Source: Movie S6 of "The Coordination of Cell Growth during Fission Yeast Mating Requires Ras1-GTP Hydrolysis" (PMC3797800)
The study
The authors use fission yeast (Schizosaccharomyces pombe) treated with mating pheromone to ask what role GTP hydrolysis by the small GTPase Ras1 plays in signalling and in polarized growth. Gap1 is the predicted GTPase-activating protein (negative regulator) of Ras1. The strains also lack cyr1, so they respond to pheromone without starvation and divide at a smaller size.

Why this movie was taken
It is one of a set comparing wild type with Ras1-regulation mutants. Caption and file order give the genotype here as cells lacking gap1; no label in the frames confirms it. Cells express CRIB-GFP (shown in grey), a marker for active, GTP-bound Cdc42. They sit on minimal medium with agarose and 10 µM pheromone. One panel; images every 10 min, each the brightest plane of a z-stack; 98 frames, so about 16 h if none were dropped. No printed clock or scale bar; the delay between pheromone addition and the first frame is not stated.

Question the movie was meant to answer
Where is active Cdc42 in these cells during pheromone exposure, how does that change over time, and how does cell shape change?

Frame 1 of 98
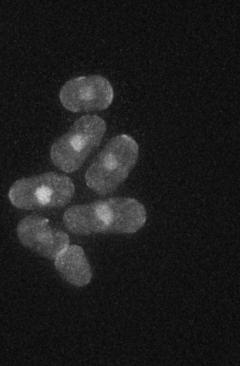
These short rods are fission yeast deciding where to grow. In fission yeast generally, GTP-bound Cdc42 marks a patch of plasma membrane and recruits the actin and exocytosis machinery that inserts new membrane and wall there. Vegetative cells place these zones at their poles and, during division, at the septum. Pheromone, acting through its receptor and Ras1, drives both a MAPK transcriptional programme and, via the exchange factor Scd1, local Cdc42 activation, so that a cell grows a mating projection (shmoo). Gap1 should return Ras1 to its GDP form; without it, Ras1-GTP should persist, and the experiment asks whether the cell can still confine Cdc42 activity to one site.

At this point the cells are still essentially vegetative in shape, with rounded ends and no projection. Active Cdc42 is weak and patchy at the cortex: one cell has a cap at one pole, the uppermost has faint stretches on its side and end, and another carries a small spot on its flank. CRIB-GFP also lines the boundary between the two lowest cells, probably sisters at a recent septum. The bright central body in most cells is nuclear CRIB-GFP, a known pool of this reporter, and should not be read as a growth site.

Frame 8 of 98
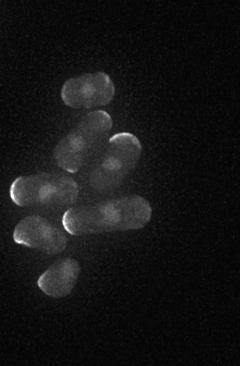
Most cells are moving from scattered, weak Cdc42 activation to one strong cortical zone, though not all have settled on a site. Over about 70 min, the long cell established a cap at one pole within 20 min and kept it, and the cell above it built a similar cap more slowly. This persistence suggests local positive feedback, probably through Scd1 and its scaffold.

The lowest pair confirms a recent division: the sisters separated, and the lower one briefly capped its new end before active Cdc42 moved to its opposite side. It stayed there, and that side is now pointed, probably an early projection. Its sister concentrated activity at the old end, spreading onto the flank.

The two cells in the middle are still switching: one moved its cap between both poles and its side, while the other's dominant signal has just changed ends. In wild type, such wandering zones are known to precede mating growth. Without Gap1, activity can evidently still concentrate locally, in broad crescents, with little overall shape change yet.

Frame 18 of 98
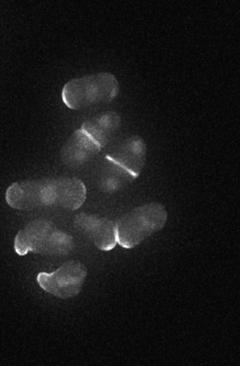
The cells now split into two programmes: the sisters that had just divided make mating projections, while three others complete another division. The sisters' active Cdc42 stayed put for about 100 min, and growth there turned each site into a narrow, bent projection. They were probably in G1, where pheromone arrest is possible; the dividing cells had probably already passed that point.

In the long cell, active Cdc42 left the polar cap as a faint band appeared mid-cell, two nuclei separated, and the band became a bright septum. About 70 min after the band appeared, the daughters are hinging apart, with active Cdc42 spreading over their new ends. The two middle cells follow later and now carry septa. So I would correct my earlier reading: these cells' caps were probably vegetative growth zones, not early mating commitment.

The uppermost cell's zone still wanders between ends and sides. The undivided cell beside the long one has elongated, and its once-stable cap is now weaker, with signal at both poles.

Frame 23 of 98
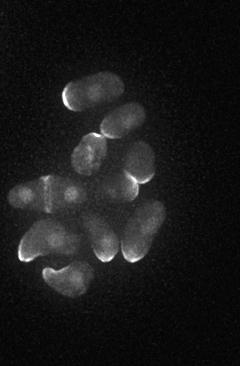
Division now dominates: the undivided cell beside the long cell's daughters has entered mitosis, and both middle cells have separated into daughters. The mitotic cell rebuilt a strong cap at one pole for about 20 min, then lost it as active Cdc42 appeared at two cortical spots mid-cell. Its nuclei moved far apart and then back toward the daughters' centres as a septal band formed, so its persistent cap also did not signify mating commitment.

One middle cell hinged apart gradually; the other split within one 10-min interval. All four daughters now have active Cdc42 at their new ends, perhaps left from septation. The long cell's daughters have kept it there for 50 min, with some elongation. Vegetative wild-type cells typically resume growth at the old end, so pheromone may be favouring this site.

The mating sisters keep their zones, though the upper projection has broadened at its base. The uppermost cell's zone switched poles and returned, so it remains uncommitted.

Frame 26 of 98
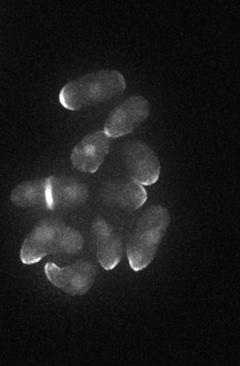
The newly divided cells are now choosing growth sites, and most keep the end made by division. The long cell's daughters have held active Cdc42 there for about 80 min, and those ends are beginning to taper. That is longer than I would expect for a mere septation remnant, and probably means local growth is sustained there.

The two middle pairs differ. In one, both daughters keep new-end zones, and one of these ends has become pointed. In the other, one daughter keeps its zone beside its sister, but the second loses it within 20 min as a small spot forms near its old end. So the new-end preference is not absolute; competition for a limited Cdc42 activator could explain such a switch.

In the dividing cell, the septal signal has gone from a faint double line to a dense plate, probably reflecting active Cdc42 on both new membranes, but the daughters remain joined. The mating sisters keep their projections, with broad zones at the tips. The uppermost cell holds one dominant pole throughout, though 30 min is too short to call commitment.

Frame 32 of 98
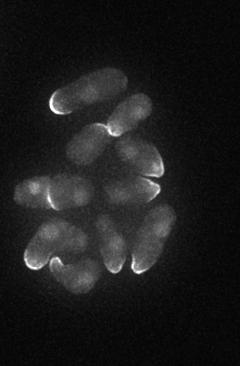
Active Cdc42 is still mobile in a freshly divided cell, and the new end wins again. The daughter that had abandoned its sister-facing end strengthened its old-end zone for 20-30 min. That zone then faded as one grew at the end beside its sister; both were briefly present, and within another 10 min only the new-end zone remained. This reciprocal exchange fits competition for a limited activator such as Scd1, and a cue from the sister is possible but untested. My earlier switch was therefore temporary.

The other middle pair, and the long cell's daughters, have kept their new-end zones and are tapering there, so sustained Cdc42 activity is now producing probable early projections.

In the dividing cell, the flat septal plate became a thin, curved line within 10 min. Septum digestion has probably begun, letting turgor bow one daughter's new end into its still-attached sister.

The uppermost cell has held one pole for about 90 min and elongated there, but earlier stable caps preceded division, so commitment remains unproven. The mating sisters retain their tip zones.

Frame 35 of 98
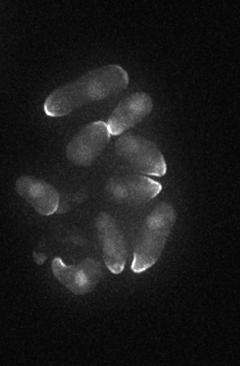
Two cells probably lyse within the same 10 min, losing nearly all their cytoplasmic and nuclear CRIB-GFP. One is the upper mating sister: its broad tip zone was intact just beforehand, and afterwards only a faint ghost and a small remnant near the former tip remain. Growing tips have thin, newly made wall, so sustained Cdc42-driven remodelling may have outrun reinforcement, although the rupture site is not visible. Loss of Gap1 probably contributes: in the companion bright-field movies, cells lacking Gap1 collapse repeatedly, while the few wild-type cells grow long projections and stay intact.

The other is a daughter of the dividing cell, lost as the pair separated. A failure during septum digestion is likely. Its surviving sister's new end now bulges outward, as expected once opposing turgor disappears, and regains weak active Cdc42 there within another 10 min.

The lower mating sister keeps its tip zone, and the other daughters keep theirs. The uppermost cell continues to elongate but now also shows active Cdc42 at its opposite pole, so its single-pole state was not final.

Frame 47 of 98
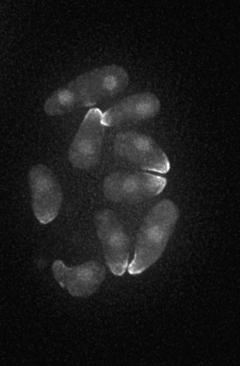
Active Cdc42 is settled in most daughters but not in all cells: the uppermost cell has entered another division. Its polar zones faded while active Cdc42 appeared at shifting spots on its flanks, and within the last 20 min its single nucleus became two well-separated ones, with a small cortical signal left mid-cell. It was short at the start and grew to about 1.7 times that length first, so pheromone may have delayed this division without preventing it. It may have passed G1 before responding, or lost sensitivity: in a related wild-type strain, G1 arrest peaks at about 8 h and then declines (PMC3701009).

The other daughters held their new-end zones for the full two hours, and growth followed them. The sisters below the uppermost cell elongated into tapering projections that press together at their tips. They do not fuse, as expected of sisters, which should share a mating type. The right-hand pair kept broad crescents but lengthened little, so strong Cdc42 activity does not alone predict extension. The lysed cell's surviving sister makes the same point: it kept its new-end cap with little change in length, width or area.

The lower mating sister held its projection tip until the last 20 min, when the tip weakened and a flank spot appeared. Even an established projection may lose its zone.

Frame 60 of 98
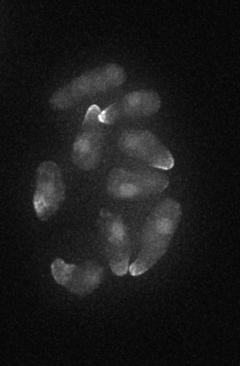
Sustained Cdc42 activity is now failing in some cells while others hold it. The lower of the right-hand pair lost its crescent within about 30 min and formed no clear replacement, leaving a bare tapered end; its sister kept a strong zone and narrowed further. The lysed cell's surviving sister also lost its cap, then regained irregular signal near the same end. Neighbours stay bright throughout, so these losses are not simply bleaching. Zones therefore remain unstable even after hours at one site.

The lower mating sister's active Cdc42 spread along its outer flank, then returned to the old projection, which is now broader and blunter. Its loss was temporary, and wandering probably widens growth.

The touching sisters keep bright tips on narrower projections. The long cell's daughters persist, though one tip has weakened.

The uppermost cell's division has gone wrong: its separated nuclei came back together within 20 min and no septum appeared over two hours, so cytokinesis probably failed. Active Cdc42 now only flashes there, in single frames, near each pole and on a flank. The nuclei then lose their distinct CRIB-GFP signal, and the cell is about a tenth shorter, which suggests it is losing turgor or viability rather than preparing to grow.

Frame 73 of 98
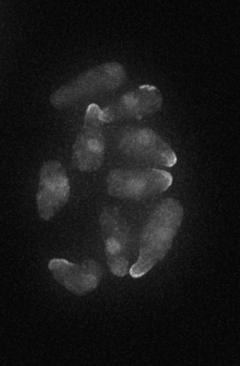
Active Cdc42 is relocating even in cells with established projections, and it often returns to the same end. In the lower of the right-hand pair, a brief arc formed at the old end, then gave way within about 20 min to a zone at the bare tapered tip, which has stayed and strengthened for 90 min. That tip was therefore only temporarily inactive, and some polarity landmark probably survived there.

One of the touching cells does the opposite: its tip faded over the last 40 min or so, and a bright zone then appeared on its rear shoulder, while its sister kept its tip. Local depletion of Scd1 or competition could explain this, but contact alone evidently does not hold the zone.

The lysed cell's surviving sister formed a clean cap, held it for some 40 min, then showed only weak flank signal, with neither a projection nor a clear gain in size. Such short-lived zones apparently do not last long enough to build one. The lower mating sister's zone spread along its projection's concave side before refocusing near the tip.

Apart from a spot in one frame, the uppermost cell shows neither zone nor septum. Its distinct nuclei have not returned, although a small bright body now lies near one end.

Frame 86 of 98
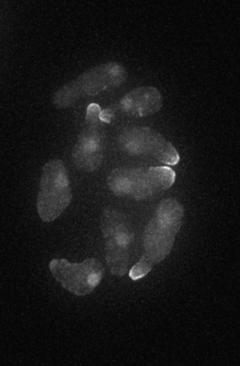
Active Cdc42 is dividing these cells into those that hold a growth tip and those that can no longer keep one. The touching cell whose zone had jumped to its rear shoulder loses it there within about 60 min. Its old projection tip then brightens beside its sister and stays active for about an hour, so that tip still attracts the zone, probably through retained landmarks. A mating-partner cue is unlikely, since sisters should share a mating type and do not fuse.

The right-hand pair keeps both crescents, now facing each other closely. One of the long cell's daughters also keeps its tip zone, and by the last 20 min its narrow tip looks set off from the body, perhaps by a constriction or partition. Its sister instead briefly activates Cdc42 near that tip, then on its opposite flank, and ends with none.

The lower mating sister's zone fades in place over about 90 min, with a transient patch in the concavity, leaving a blunt, inactive projection. Projection shape therefore does not guarantee continued Cdc42 activity.

The uppermost cell still lacks a zone and keeps dimming. A faint dark gap is emerging across its middle, without any Cdc42 band, so a late or abnormal partition may be forming.

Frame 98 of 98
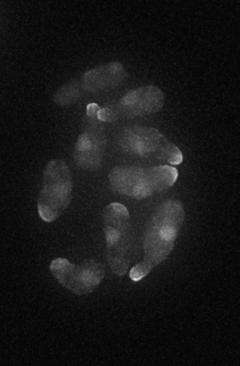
Cells that had lost their zones can still rebuild one, so polarity is unstable rather than exhausted. The long cell's inactive daughter first activates Cdc42 on a flank, then within about 20 min at the rounded end opposite its tapered tip, and keeps that broad cap for over an hour. This fits a patch that forms, moves and is stabilized by feedback, now ignoring the old projection. The lysed cell's surviving sister likewise builds a polar cap and holds it for about 90 min. The lower mating sister's projection tip reactivates within 20 min, then waxes and wanes, so its inactivity was temporary.

The right-hand pair and the touching sisters keep their tip zones, while the long cell's other daughter keeps its set-off, brighter tip.

The dark gap across the uppermost cell has deepened into a boundary between two unequal compartments. Delayed or abnormal partitioning is possible, but no septal Cdc42 band was visible. The cell is also about a fifth shorter and a quarter narrower than when it entered mitosis, and dimmer than its neighbours, so its contents may instead be shrinking apart as it declines.

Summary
Pheromone and the polarity machinery both control where Cdc42 is activated; active Cdc42 directs secretion and wall growth, so where its zone stays the cell can extend. Seven short, mostly unpolarized cells concentrated weak, scattered activity into polar or lateral caps within about 70 min. The lowest sisters formed bent projections by about 3 h. Three other cells divided at roughly 2–4 h and a fourth by 5.5 h, moving active Cdc42 from poles to septum, so early caps did not signify mating commitment. Most daughters then polarized at their new ends and tapered there. Two cells probably lysed at 5.5 h. The uppermost cell entered mitosis near 7.5 h, but its nuclei came back together without a septum; it then lost its zones and distinct nuclear signal, shrank, and late showed a dark boundary. From about 7.5 h, established zones faded, moved or returned, while others lasted for hours. At about 16 h, broad or blunt projections coexisted with narrow tips, and two cells had rebuilt caps at rounded ends. Scaffold-mediated positive feedback, known in this yeast (PMC7002011), together with competition for limited activators probably explains this, but neither was measured.

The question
Without Gap1, active Cdc42 still concentrates at one dominant cortical site in most cells, usually a pole or projection tip. Zones first wander (frames 1–8), move to septa during division (11–33), then persist at new ends (26–47). Later, some fade, jump or return (47–98). Shape follows persistence: sustained zones accompany tapering or bent projections, while wandering accompanies broadening and blunt tips. Lasting zones do not always give fast extension. The companion wild-type CRIB-GFP movie helps: two sister cells also polarize at their new ends, but keep one tip zone each and build much longer, narrow projections, while a third stays oval with shifting patches. New-end choice and early wandering are therefore not peculiar to losing Gap1; late loss of established zones, short blunt growth and lysis probably are effects of it. The comparison rests on few cells, Ras1-GTP is not shown, and a single plane may miss zones. Because other work reports no Ras1 patch in cells lacking Gap1 (PMC6070293), the local Cdc42 zones here may be focused by feedback downstream of Ras1; this is a guess.

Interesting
1. Daughters prefer the new end beside their sister; one left it and returned (frames 23–32). A septation landmark or a local cue from the sister could explain this. The preference is clear, and wild-type sisters share it, so it does not need loss of Gap1; its cause is uncertain. Separating sisters by micromanipulation, or deleting new-end landmarks, would distinguish them.

2. A mating sister lost its contents while its tip zone was intact (between frames 33 and 34). Thin new wall, or local digestion as in an untimely fusion attempt without a partner, could be responsible; poorly focused Fus1-directed digestion lyses mating cells (PMC9671092). Lysis is likely, but its site is unseen. Imaging a wall dye and the fusion formin Fus1, and counting lysis in *gap1* and *gap1 fus1* mutants, would test this.

3. The uppermost cell's separated nuclei came together with no Cdc42 septal band; the cell then lost its distinct nuclear signal, shrank by about a fifth in length and looked partitioned (frames 47–98). Failed cytokinesis followed by decline, or a delayed abnormal partition, could explain this. I am moderately sure division was abnormal; whether pheromone or loss of Gap1 caused it is unknown. Markers for nuclei, the actomyosin ring, septum and viability, with and without pheromone, would tell.

